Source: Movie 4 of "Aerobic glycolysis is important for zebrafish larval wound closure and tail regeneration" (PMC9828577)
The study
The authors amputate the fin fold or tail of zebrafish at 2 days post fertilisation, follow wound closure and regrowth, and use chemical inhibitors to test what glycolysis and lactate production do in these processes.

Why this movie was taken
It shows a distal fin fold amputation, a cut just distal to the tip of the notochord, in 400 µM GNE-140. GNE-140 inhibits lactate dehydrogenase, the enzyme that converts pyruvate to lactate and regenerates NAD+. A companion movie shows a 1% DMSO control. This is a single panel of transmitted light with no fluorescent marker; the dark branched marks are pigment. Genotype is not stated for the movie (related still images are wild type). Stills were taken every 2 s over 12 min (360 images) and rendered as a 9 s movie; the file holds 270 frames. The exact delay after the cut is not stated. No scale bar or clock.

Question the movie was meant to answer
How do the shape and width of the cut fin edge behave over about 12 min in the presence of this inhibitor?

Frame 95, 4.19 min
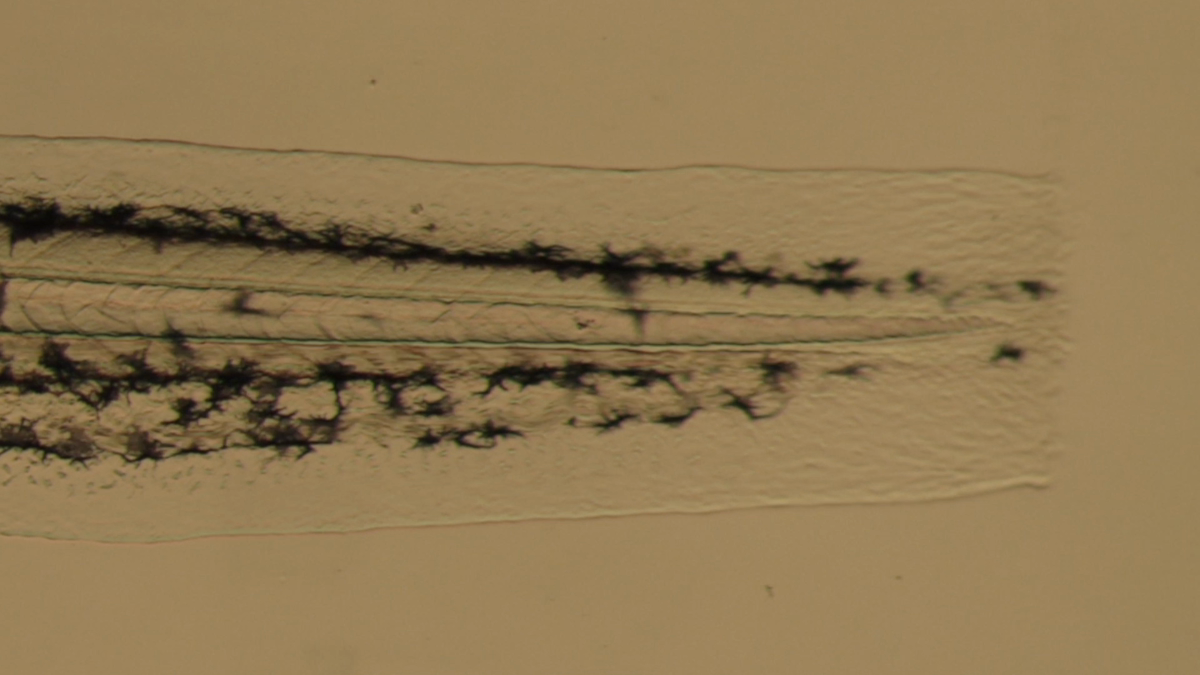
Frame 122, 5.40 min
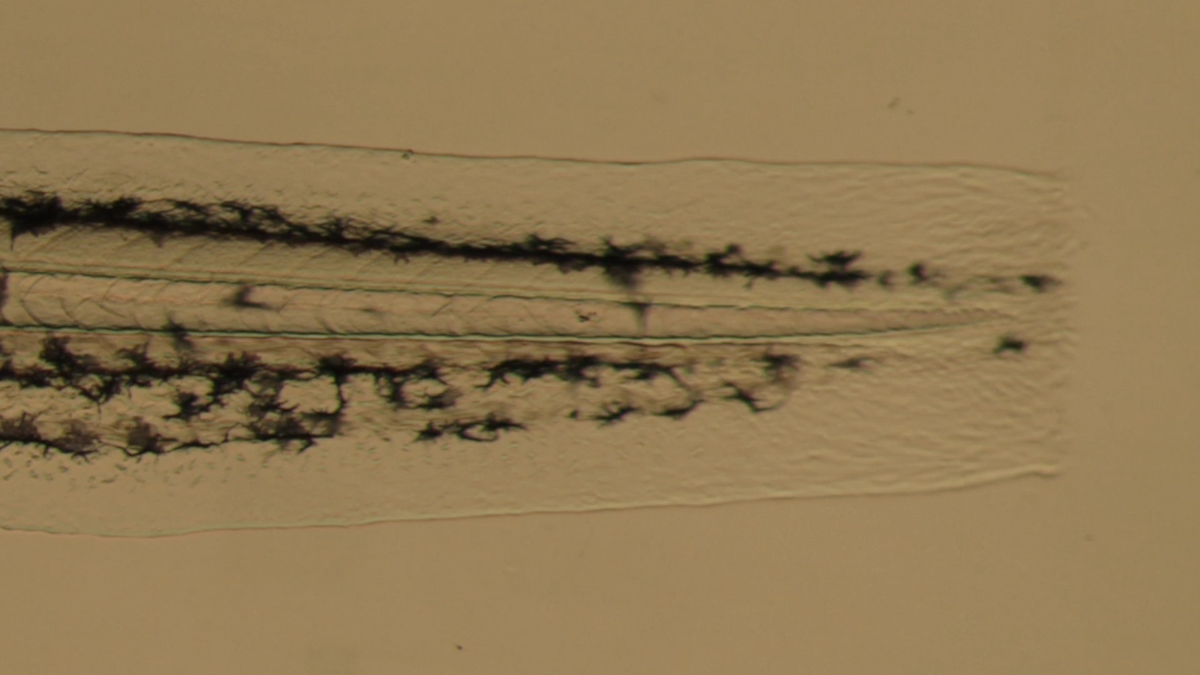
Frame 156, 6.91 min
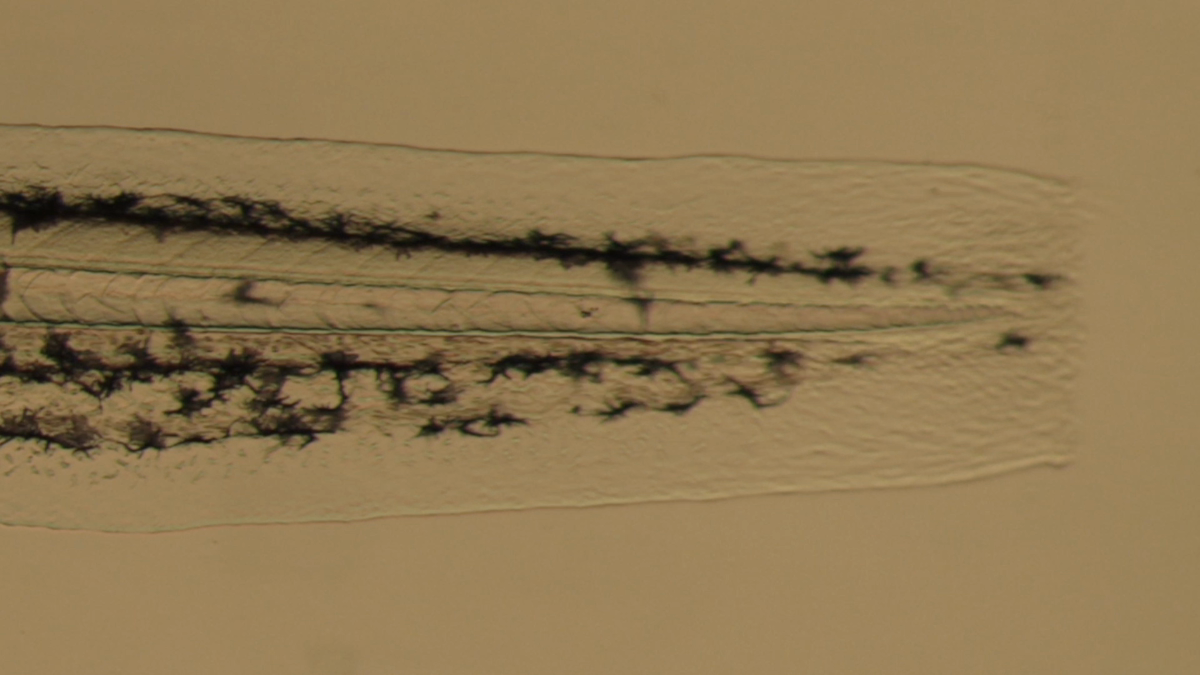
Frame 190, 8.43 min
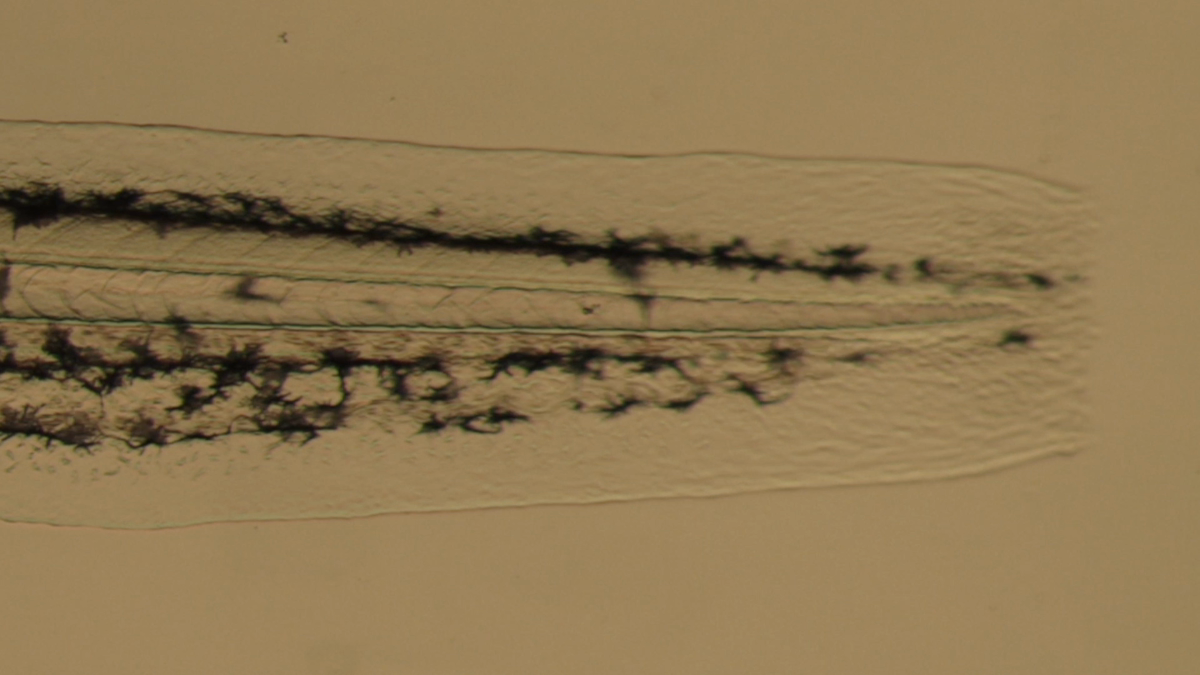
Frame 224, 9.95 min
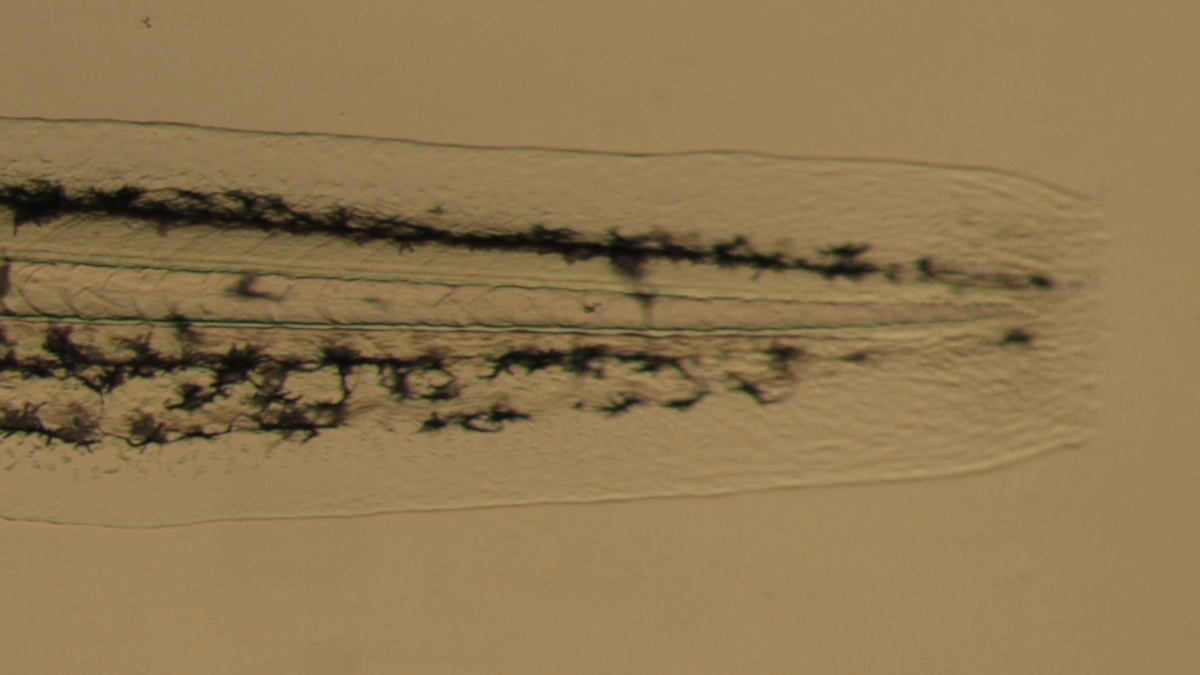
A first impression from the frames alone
Closure under GNE-140 starts late, speeds up, runs steadily, then nearly levels off. Seen: the cut end stays broad and square through about 4 min. It then narrows convincingly from about 5 min, by nearly 30% in total, and slows after about 11 min, while the mid-tail fold keeps its width. A uniformly weak motor would be expected to give low contraction from the start, not a quiet phase followed by a steady one. Known: an actomyosin cable takes minutes to assemble in larval fin folds. Inference: the inhibitor may affect assembly or the start signal more than the later force, or mitochondrial ATP or phosphocreatine may take over after a delay. An earlier filming start relative to the cut could give the same curve.

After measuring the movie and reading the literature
Slow, late-starting fin wound contraction under GNE-140
In one larva treated with a lactate-dehydrogenase blocker, the cut fin edge hardly narrows for about two to three minutes of filming, then speeds up gradually and is still narrowing at twelve minutes; the contraction is slower than in three other movies, but whether its start is truly delayed cannot be told because the time of the cut is not given.

What cannot be tested comes first: the delay between cut and filming is not stated for any movie, there is one larva per condition, and no myosin, actin or ATP marker. A true drug-induced lag therefore cannot be separated from earlier filming.

After a larval fin fold is cut, the raw edge is drawn in over minutes. I followed the two cut corners in one larva bathed in GNE-140, an inhibitor of lactate dehydrogenase. The gap between them hardly changes for two to three minutes, then shrinks by 26%, while mid-tail width stays the same. This holds for ten near-corner tracking choices and for backward tracking. Two parts of the first description do not hold. There is no distinct switch-on: the rate climbs smoothly to 4% per minute between minutes 2 and 7. There is no plateau: the edge still narrows at about 2.4% per minute at the end.

Compared with the three other movies, this larva is slower in 3 of 3 on measures that do not need the cut time. Going from 2% to 10% narrowing takes 2.8-3.0 min, against 1.5-2.6 min, and peak speed is 3.7-4.0% per minute, against 6.0-13.5. The near-flat opening is in this movie only, 1 of 4; the others already narrow by at least 1.3% per minute in the first minute. That speaks against a pure slow-down, as does the fit: slowing the untreated curve 2.7-2.8-fold predicts 0.6 and 0.9% in the first two minutes, where 0.3 and 0.06 were measured. In 3 of 3 comparisons the best fit needs slowing and a later start, but the fitted offset runs from about 1 to 3 min depending on the reference larva.

Known biology makes a quiet start unsurprising: in normal larvae actin and myosin gather by 5 min, before the main contraction, and the cable is complete by 8 min. The oxamate larva has no flat phase, which does not favour a lag shared by LDH inhibitors, though oxamate lowers wound-edge actin.

The source paper reports wider wounds at 10 min under GNE-140 (Figure S3) and calls the oxamate effect 'inhibited/delayed'; none of the figures I opened plots the minutes in between. A caution: the stated 4 mM stock would mean about 10% DMSO at 400 uM, unless it is a misprint, and isosmotic media alone reduce larval wound responses.

Seen: a slower contraction with a quiet opening in one larva. Untested: its cause, and whether the start is delayed.

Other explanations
1) A true drug delay in cable assembly or start signal, on top of slowing (0.2). FOR: near-flat opening in 1 of 4 movies, only under GNE-140; an offset is needed in 3 of 3 comparisons; oxamate lowers wound-edge actin with phospho-myosin nearly unchanged. AGAINST: no distinct onset; fitted offset ranges 1-3.3 min depending on the reference larva; cut times unknown; oxamate, the other LDH inhibitor, has no flat phase. 
2) Medium or vehicle effect (0.12). Methods give a 4 mM GNE-140 stock in DMSO and a working dose written '400 mM', labelled 400 uM in Figure S3. Taken literally this means about 10% DMSO, against a 1% control, though the stock figure may be a typing error. Isosmotic media reduce the larval wound response. AGAINST: true DMSO content unknown; DMSO crosses membranes. 
3) Difference between individual larvae with no drug effect (0.05): cannot be excluded with one larva per condition, but the paper's group data show a GNE-140 effect at 10 min. 
4) Mitochondrial ATP or phosphocreatine taking over (0.03): untested; azide alone left width at 10 min unchanged. 
5) Tilt or defocus: rejected as main cause; mid-tail width steady, visible tapering and folds.

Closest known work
Nearest: PMC9828577 (source, opened): same drug and same reduced narrowing at 10 min; 'inhibited/delayed' is said of oxamate. Left as new: only the width curve of one GNE-140 larva and its comparison with three others. PMC3527495 (opened): normal 2 dpf fin fold; actin and myosin gather by 5 min before the main contraction, cable by 8 min; no LDH inhibitor. PMC7721437 (opened in passages): larval wound contraction over 15-20 min and its reduction in isosmotic media; 3 dpf laceration, basal-cell speed. PMC6371416 (not opened, abstract opening only): LDH-A inhibition and hepatic stellate cell contraction. PMC9131269 (not opened): lactate metabolism and macrophages in fin regeneration.

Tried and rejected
Slowing alone (untreated 1.1-1.4%, DMSO 2.4-2.8%, oxamate 1.4-1.6% rms), offset alone (5.9-6.6, 2.1-2.8, 3.0-3.4%) and lower amplitude alone (5.0-5.5, 5.0-5.5, 3.2-3.5%) all fit worse than slowing, offset and amplitude together (0.3-0.4, 0.5, 0.5-0.7%), which however has three free parameters. My first draft leaned on slowing alone; a check went against it and I have withdrawn that. Automatic mid-tail outline: usable only away from debris. Tracks 30-60 px inside the corner: wandered. DMSO forward track jumps in the last frames and was masked; its backward track drifts early and was not relied on. No duplicate frames or large splices, only a small jump at frames 233-234. The larva in S3A does not obviously match this movie.

